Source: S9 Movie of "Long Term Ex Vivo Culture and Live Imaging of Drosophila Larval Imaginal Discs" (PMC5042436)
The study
The authors develop a culture medium for Drosophila larval imaginal discs kept outside the animal, and use confocal time-lapse imaging to follow cells in wing, antennal and eye discs, including the retinal basal glia of the eye disc.

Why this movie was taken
It follows the cell-cycle state of one glial type. A mid-third-instar eye-antennal disc of genotype MZ97>Fucci was cultured at 25°C. MZ97-Gal4 is used as a marker of wrapping glia, one of the three main types of retinal basal glia, so only MZ97-positive nuclei should be visible. Fucci combines two reporters: GFP-E2F (green; present in G2, M and G1) and mRFP1-CycB (magenta; present in S, G2 and M). Green alone is read as G1, magenta alone as S, and both together (whitish) as G2/M. Single view; the orientation of the disc is not labelled. The clock (h:min:s) runs from 0:00:00 to 23:10:02, about 10 min per frame. Scale bar 30 µm.

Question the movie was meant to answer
How do the cell-cycle reporter colours of individual MZ97-positive glia behave over time, and does this depend on where the cells are?

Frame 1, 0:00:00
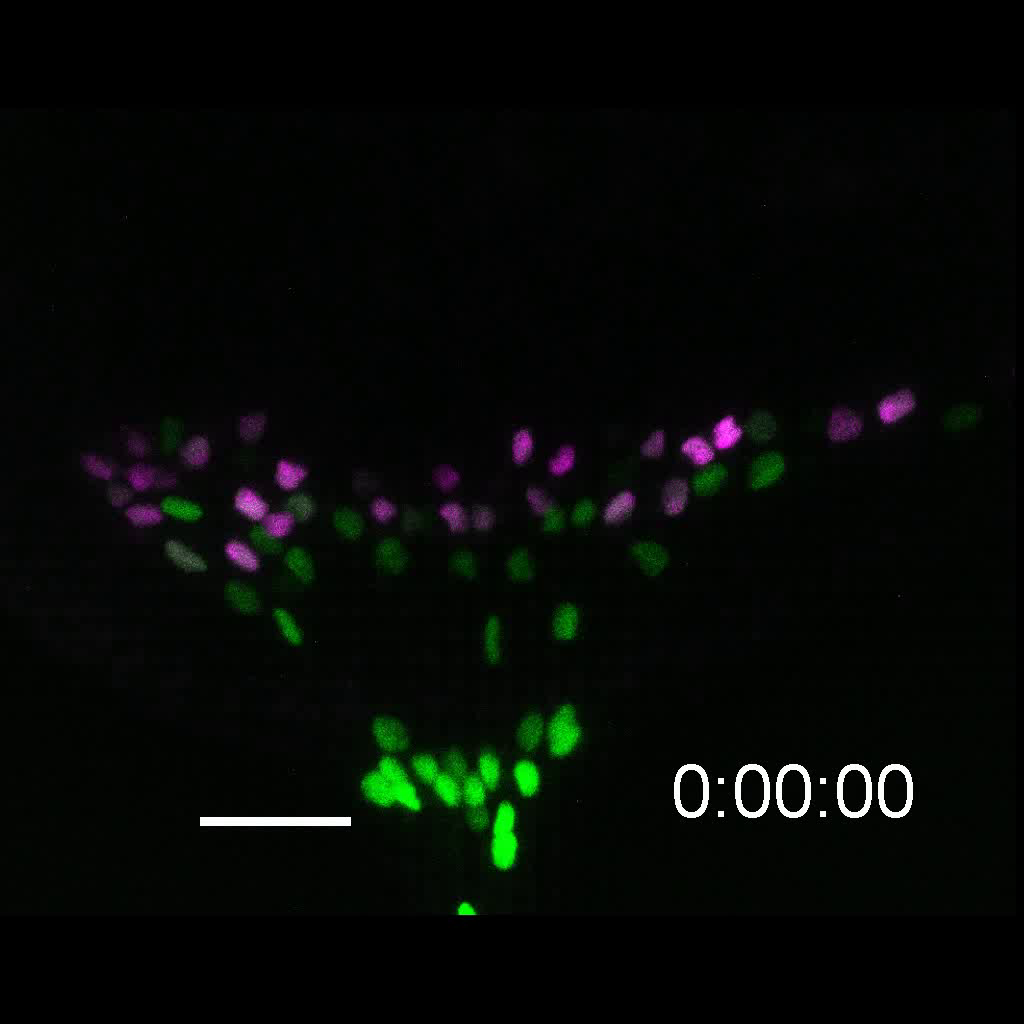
Retinal basal glia are born in and around the optic stalk and migrate onto the basal surface of the eye disc, following the photoreceptors that differentiate behind the morphogenetic furrow. In other work, the outer perineurial glia proliferate and migrate, and those that contact photoreceptor axons become wrapping glia, which ensheathe the axons running back through the stalk to the brain. MZ97 marks this wrapping population, so the movie asks whether these cells still cycle.

Fucci reads the cycle through protein destruction: GFP-E2F is degraded in S phase, while mRFP1-CycB is degraded from late mitosis through G1.

At the start, cell-cycle state already differs by position. In the broad, curved band, probably the front of the glial field, many nuclei carry CycB, alone (S) or with some E2F (G2/M), mixed with E2F-only G1 neighbours. Behind it, the sparse nuclei and the tight cluster where the field narrows, presumably at the optic stalk, show only E2F, consistent with G1. The cluster's very strong signal may mean long accumulation during arrest, but stronger driver activity or overlapping nuclei could contribute. One frame cannot separate arrest from a long G1, nor show whether the CycB-positive cells will divide.

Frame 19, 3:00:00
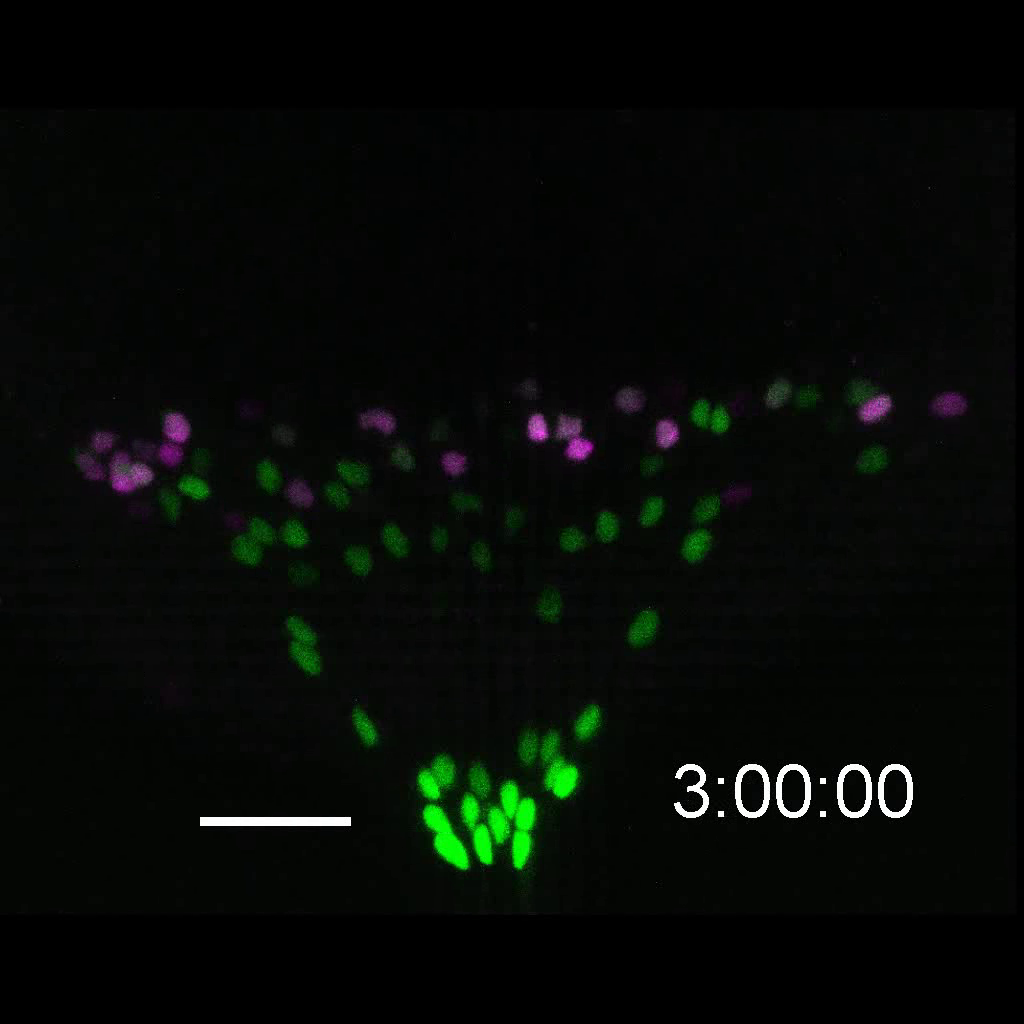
The glia sort more sharply by cell-cycle state: CycB is now largely confined to the front edge and lateral ends of the field, while the rows just behind have become almost entirely E2F-only. Single cells make this switch. At least seven nuclei at or near the front lose CycB over about 20–40 minutes and keep E2F, as expected when the APC/C destroys CycB. Each stays one compact nucleus, whereas dividing antennal-disc cells with the same reporters spread their signal through the cell and give two E2F-only nuclei. These glia therefore probably become G1-like without mitosis; other work also finds that MZ97-positive glia do not divide [PMC7595039]. Two adjacent E2F-only nuclei near the front are not sisters: they lost CycB separately, by about 1:20 and 2:10, and met.

Some G1-like glia also move back from the band toward the presumed stalk. Along one flank, a slender nucleus travels roughly 25 µm in three hours, with others following in file, perhaps guided by axon bundles.

The stalk cluster shows no CycB throughout, favouring arrest or a long G1. Its nuclei remain very bright even where they separate, so overlap alone does not explain their signal; accumulated reporter or stronger driver activity remain possible.

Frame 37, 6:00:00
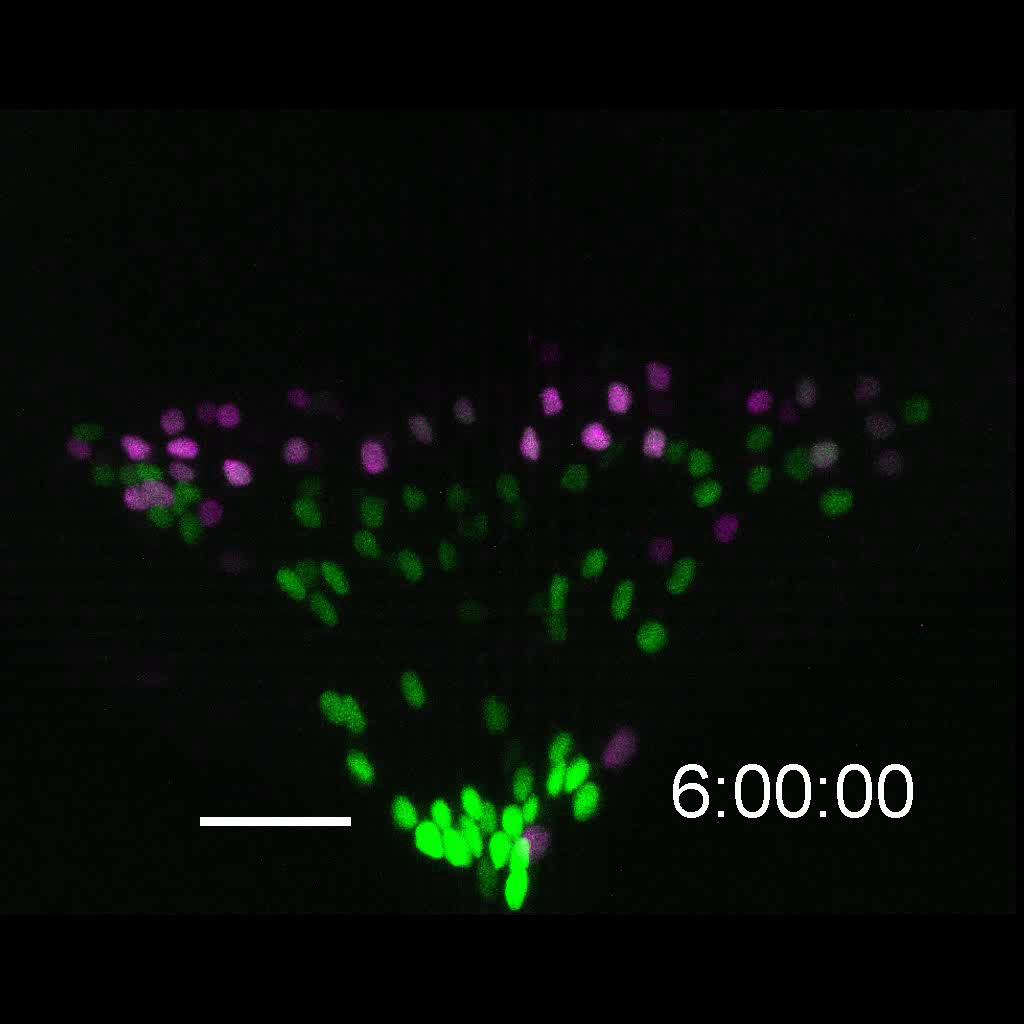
Wrapping glia keep moving toward the presumed stalk, and cell-cycle state does not strictly decide which cells move. E2F-only nuclei, mostly slender and aligned along their paths, descend both flanks and the middle of the field, and some join the bright cluster. Among them, one CycB-positive nucleus covers roughly 35 µm along a flank in about 1.5 hours, so G1 is not required for travel. Another CycB-positive nucleus arises beside the cluster: it is barely detectable at about 4:20 and brightens in place until 6:00, so it did not migrate there from the disc within this view. It may have newly switched on the driver or risen from another depth.

The front keeps its CycB-positive cells partly because new ones light up. Several faint nuclei, mostly with CycB from the start, appear within or just ahead of the leading row and brighten over one to three hours, probably cells newly switching on MZ97 while in S or G2. Others leave the state: at one lateral end, the outermost CycB-positive nucleus becomes E2F-only by 4:30 as a single nucleus, without dividing. At the opposite end, more G1-like cells now intermingle with CycB-positive ones, probably partly from such switches.

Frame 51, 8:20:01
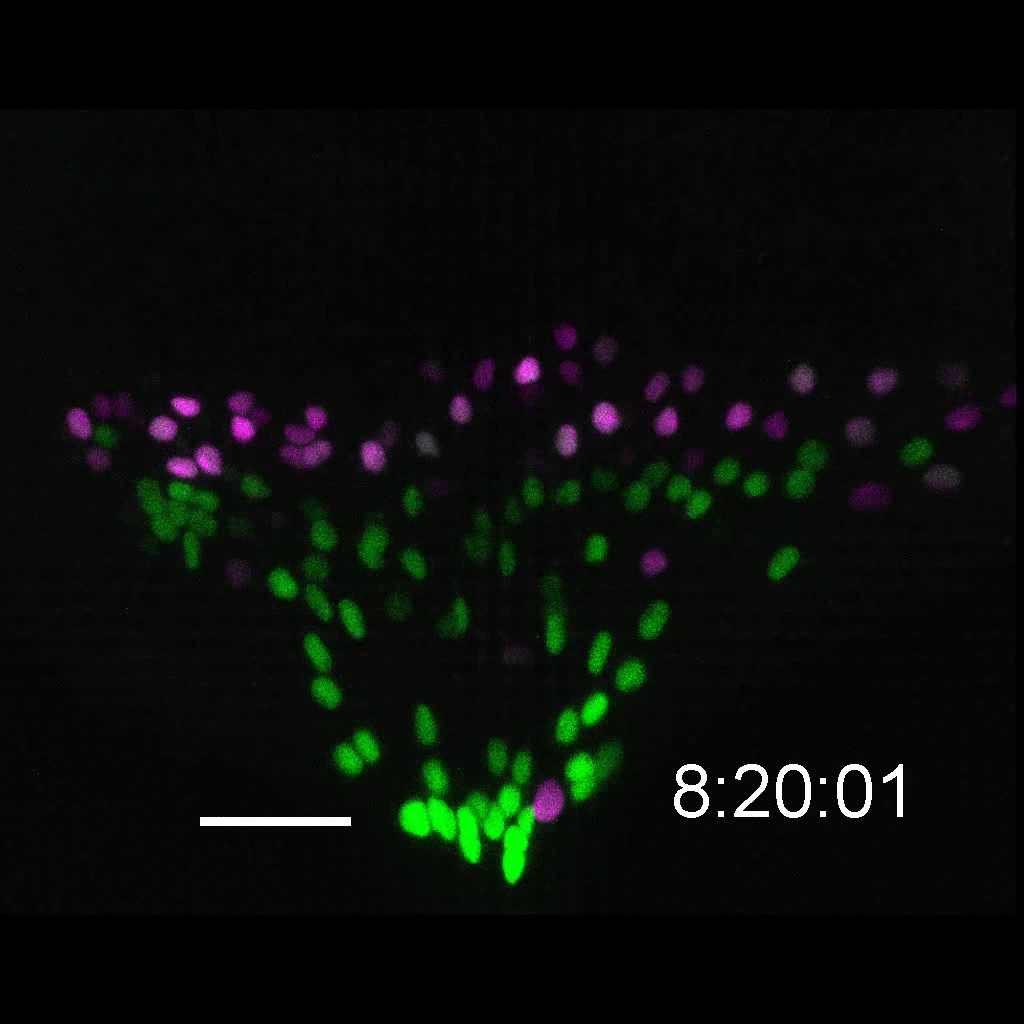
Wrapping glia are crossing from the CycB-positive front into the E2F-only zone behind it, where G1-like cells accumulate. Near the middle of the field, a double-positive (G2/M) nucleus drops about 10 µm behind the front and loses CycB between roughly 6:50 and 7:30, as expected when the APC/C becomes active. It stays a single nucleus; the E2F-only partner beside it at 7:30 was already there at 6:00, so the pair are not sisters. At one lateral end, the mixed group resolves into CycB-positive cells ahead and a compact E2F-only group behind.

The front is not depleted, because faint CycB-positive nuclei keep appearing in and ahead of the leading row and brighten there, probably as new cells switch on MZ97. Much of the forward spread comes from these new nuclei rather than from migration of the old row.

Position is not absolute. The CycB-positive traveller on the flank turns gradually from CycB-positive to dim E2F-positive between 6:20 and 6:50, without dividing. The CycB-positive nucleus beside the stalk cluster persists and brightens, and carries weak E2F. Another, faint at first, appears deep in midfield. E2F-only cells keep filing stalkward.

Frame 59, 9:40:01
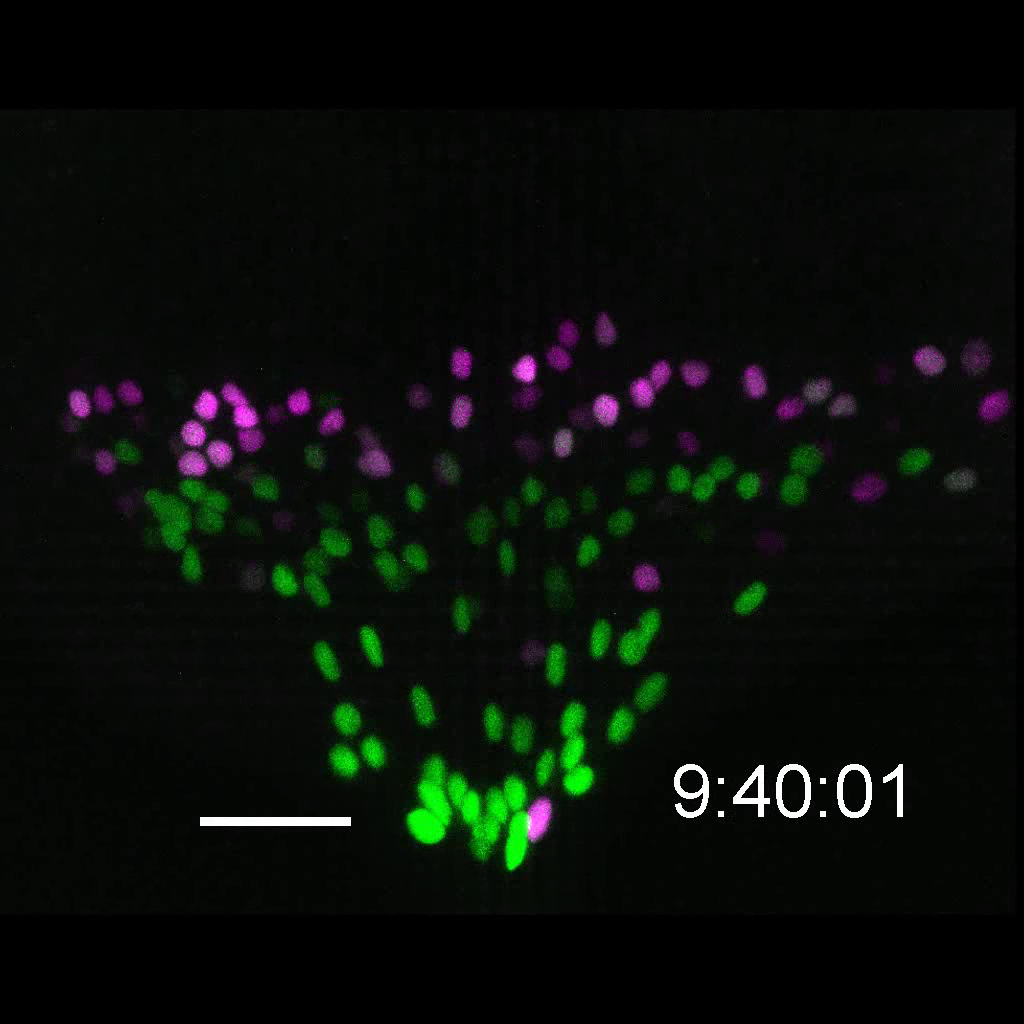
Wrapping glia still keep a CycB-positive front and E2F-only cells behind, but single cells move back and forth across the boundary. Near the middle, a double-positive (G2/M) nucleus drops about 7 µm behind the front by 8:50, then returns by 9:40 still carrying CycB, so stepping back does not by itself bring CycB loss. A neighbour behind the front changes from both reporters to E2F-only by about 9:10, and another follows by 9:40. Both remain single nuclei, so they probably become G1-like without dividing. Meanwhile, faint CycB-positive nuclei emerge in the gap behind the leading row, suggesting that MZ97 switches on there too.

The CycB-positive cell at the stalk cluster elongates and moves about 8 µm toward the disc by 8:50, then returns. It is motile rather than lodged. Its CycB brightens, and it also carries weak E2F within the same nuclear outline, consistent with late S or early G2.

Stalkward travel is uneven: one outlying E2F-only cell covers roughly 9 µm, whereas a pair near the stalk stalls and is joined by another. At one lateral end of the front, CycB-positive cells spread outward.

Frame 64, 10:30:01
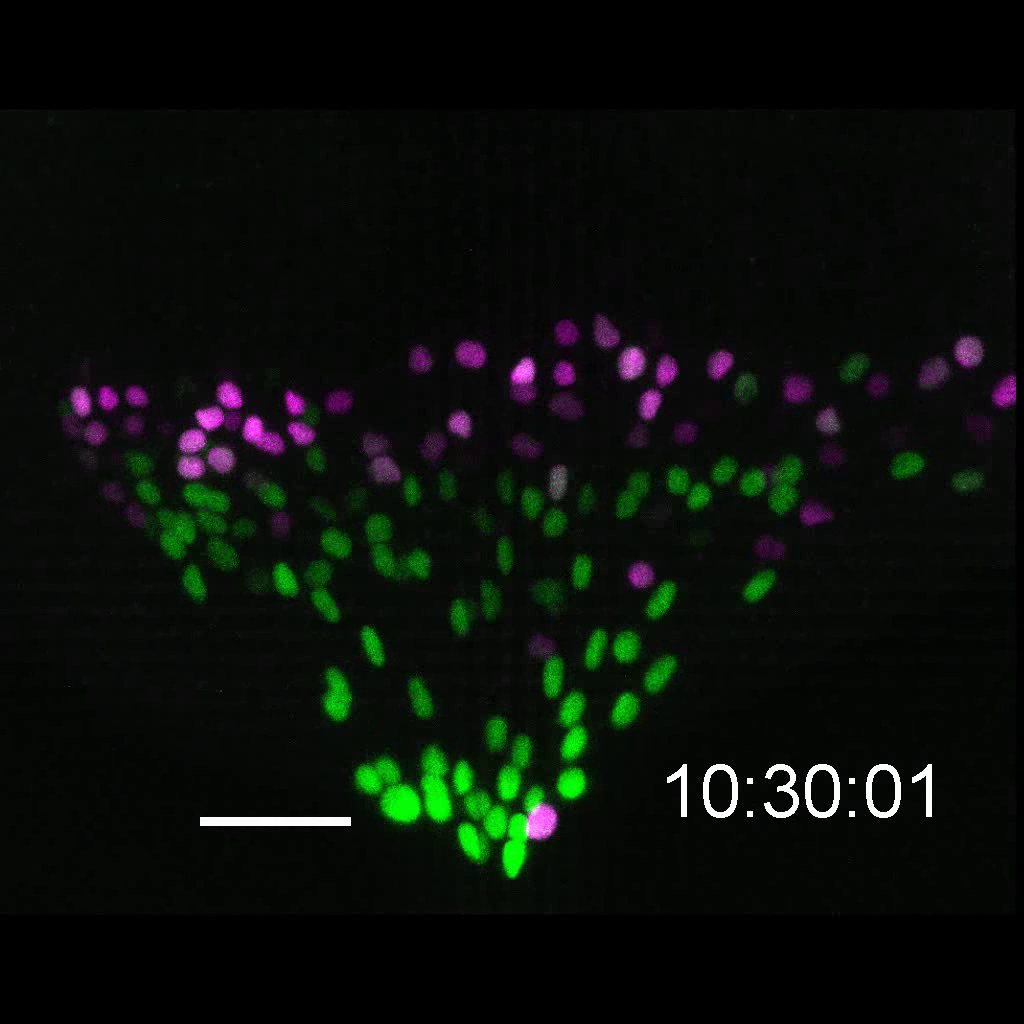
Wrapping glia can lose CycB without leaving the front. At the edge of the field, one double-positive (G2/M) nucleus progressively loses CycB and is E2F-only by 10:30, while moving about 9 µm forward and sideways, as expected when the APC/C destroys CycB. It remains one compact nucleus throughout, so it probably becomes G1-like without dividing. Another, farther along the lateral end, becomes mostly E2F-positive in place. Conversely, a double-positive nucleus in the middle falls about 8 µm behind the front and keeps both reporters. Location therefore predicts cycle state only on average.

Migration is similarly uncoupled: a CycB-positive cell on the flank moves roughly 11 µm inward, mostly by 10:10, then pauses.

Near the presumed stalk, two E2F-only cells advance to the cluster while one of its brightest nuclei shifts about 7 µm toward them, so G1-like cells there remain mobile. Just behind, a follower catches a leader that has drifted back; this touching pair is a meeting, not a division. The CycB-positive stalk cell rounds up but has not divided.

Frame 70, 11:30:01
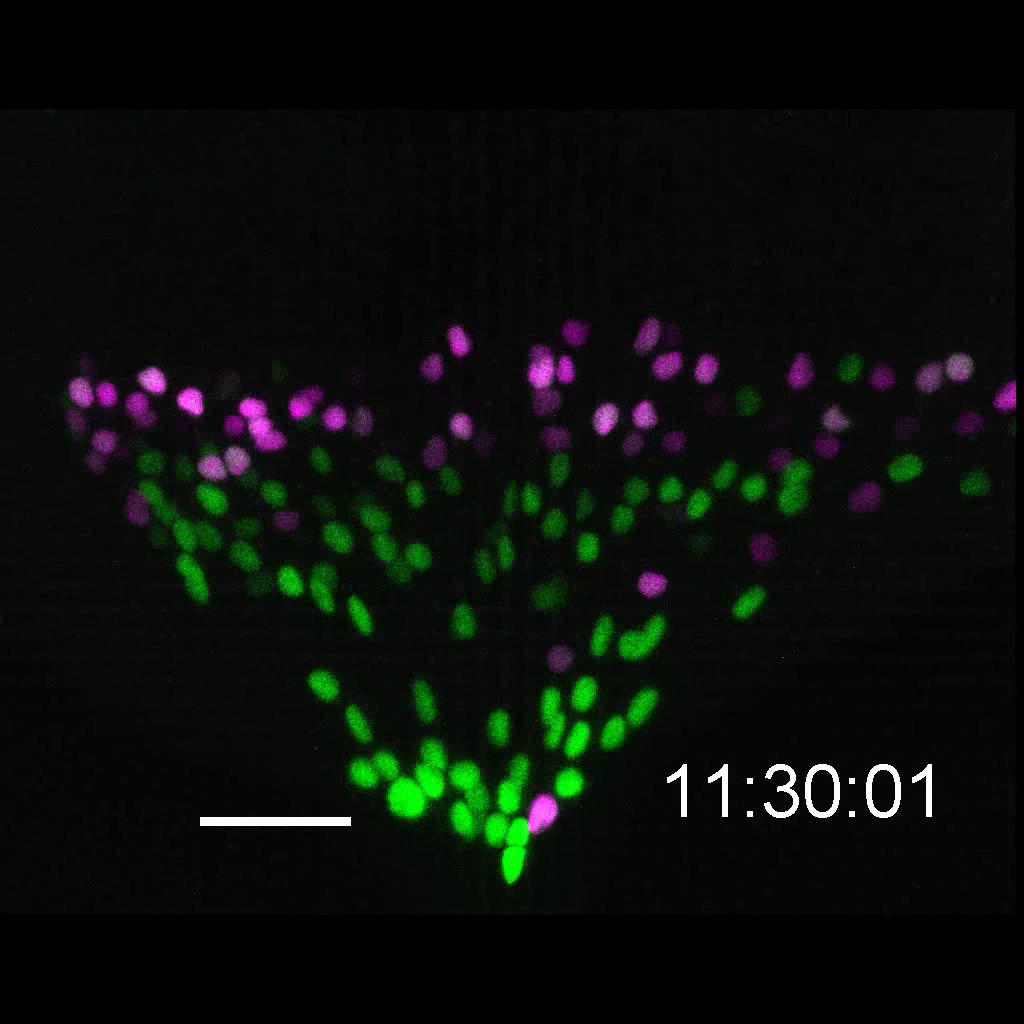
Wrapping glia just behind the front are losing CycB, probably entering a G1-like state without dividing. The double-positive (G2/M) nucleus that had dropped back in the middle keeps E2F but loses CycB over about 40 minutes while barely moving. A neighbour in the same band, farther toward the flank, changes likewise and is E2F-only by 11:30. Retaining both reporters was therefore a delay, not a stop. APC/C activation would explain the loss, and each nucleus stays single and compact as it changes, with none of the signal spreading expected in mitosis.

Deeper CycB-positive cells do not follow: two midfield nuclei persist, and the one beside the stalk cluster elongates again without dividing.

On one flank, the touching E2F-only pair separates, touches again and ends about 10 µm apart, supporting a meeting between migrants. Across the field, another E2F-only follower catches its neighbour, while a CycB-positive flank cell moves roughly 10 µm outward, mostly after 11:10.

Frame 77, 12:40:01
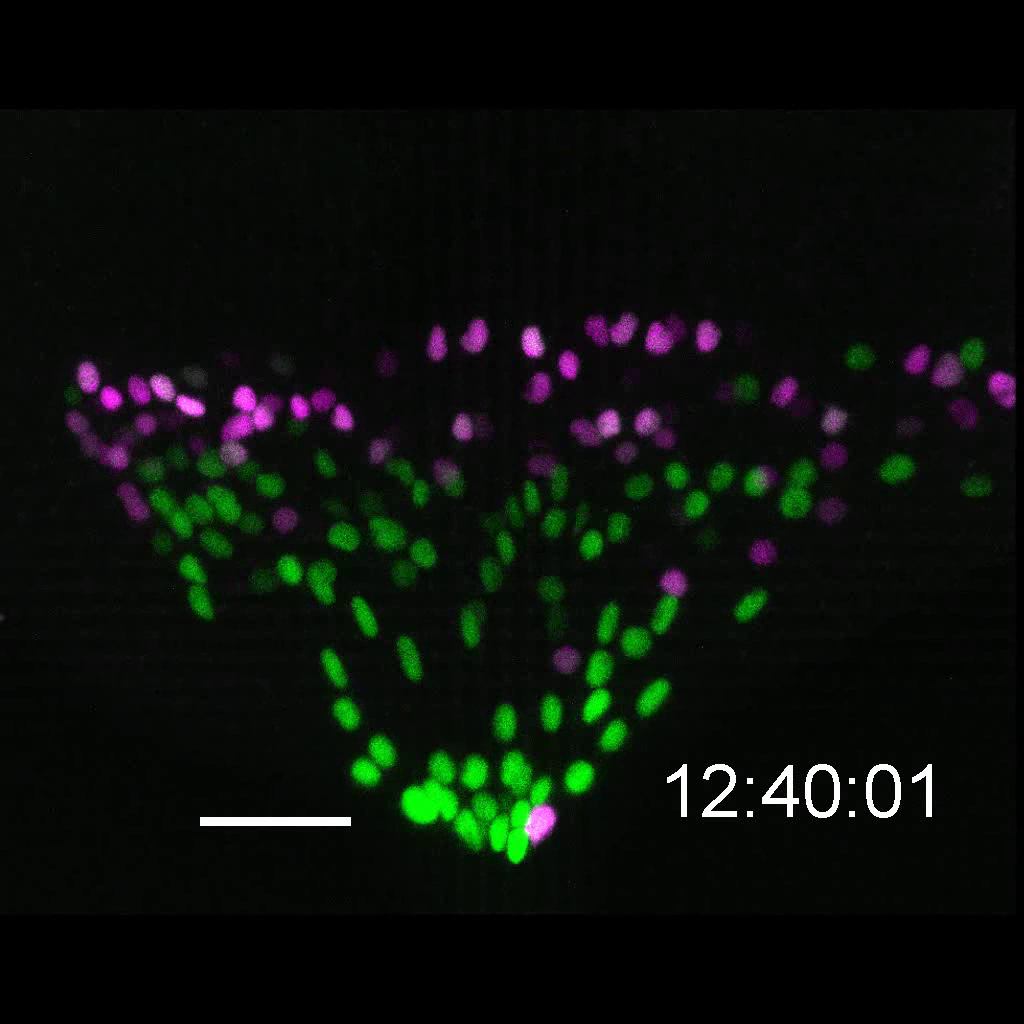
The wrapping glia lose CycB in two more places at the front, probably by entering G1. At one lateral end, a double-positive (G2/M) nucleus becomes E2F-only by about 12:20 while edging forward. At the opposite end, one of two adjacent double-positive nuclei probably turns E2F-only almost in place as its partner keeps CycB. Neither resolves into sisters. Meanwhile, middle CycB-positive nuclei advance about 5–6 µm and line up along the leading edge, so the cycling front continues to move outward.

Stalkward travel is reversible. One slender E2F-only nucleus approaches the cluster by 11:40, then probably turns back about 15 µm into the disc by 12:20, before drifting stalkward again. G1-like cells are therefore not committed to joining the cluster. On the nearby flank, two E2F-only nuclei meet around 12:20 and separate, again without evidence of division.

The deeper CycB-positive cells, including the mobile stalk cell, still persist undivided, consistent with prolonged S or G2.

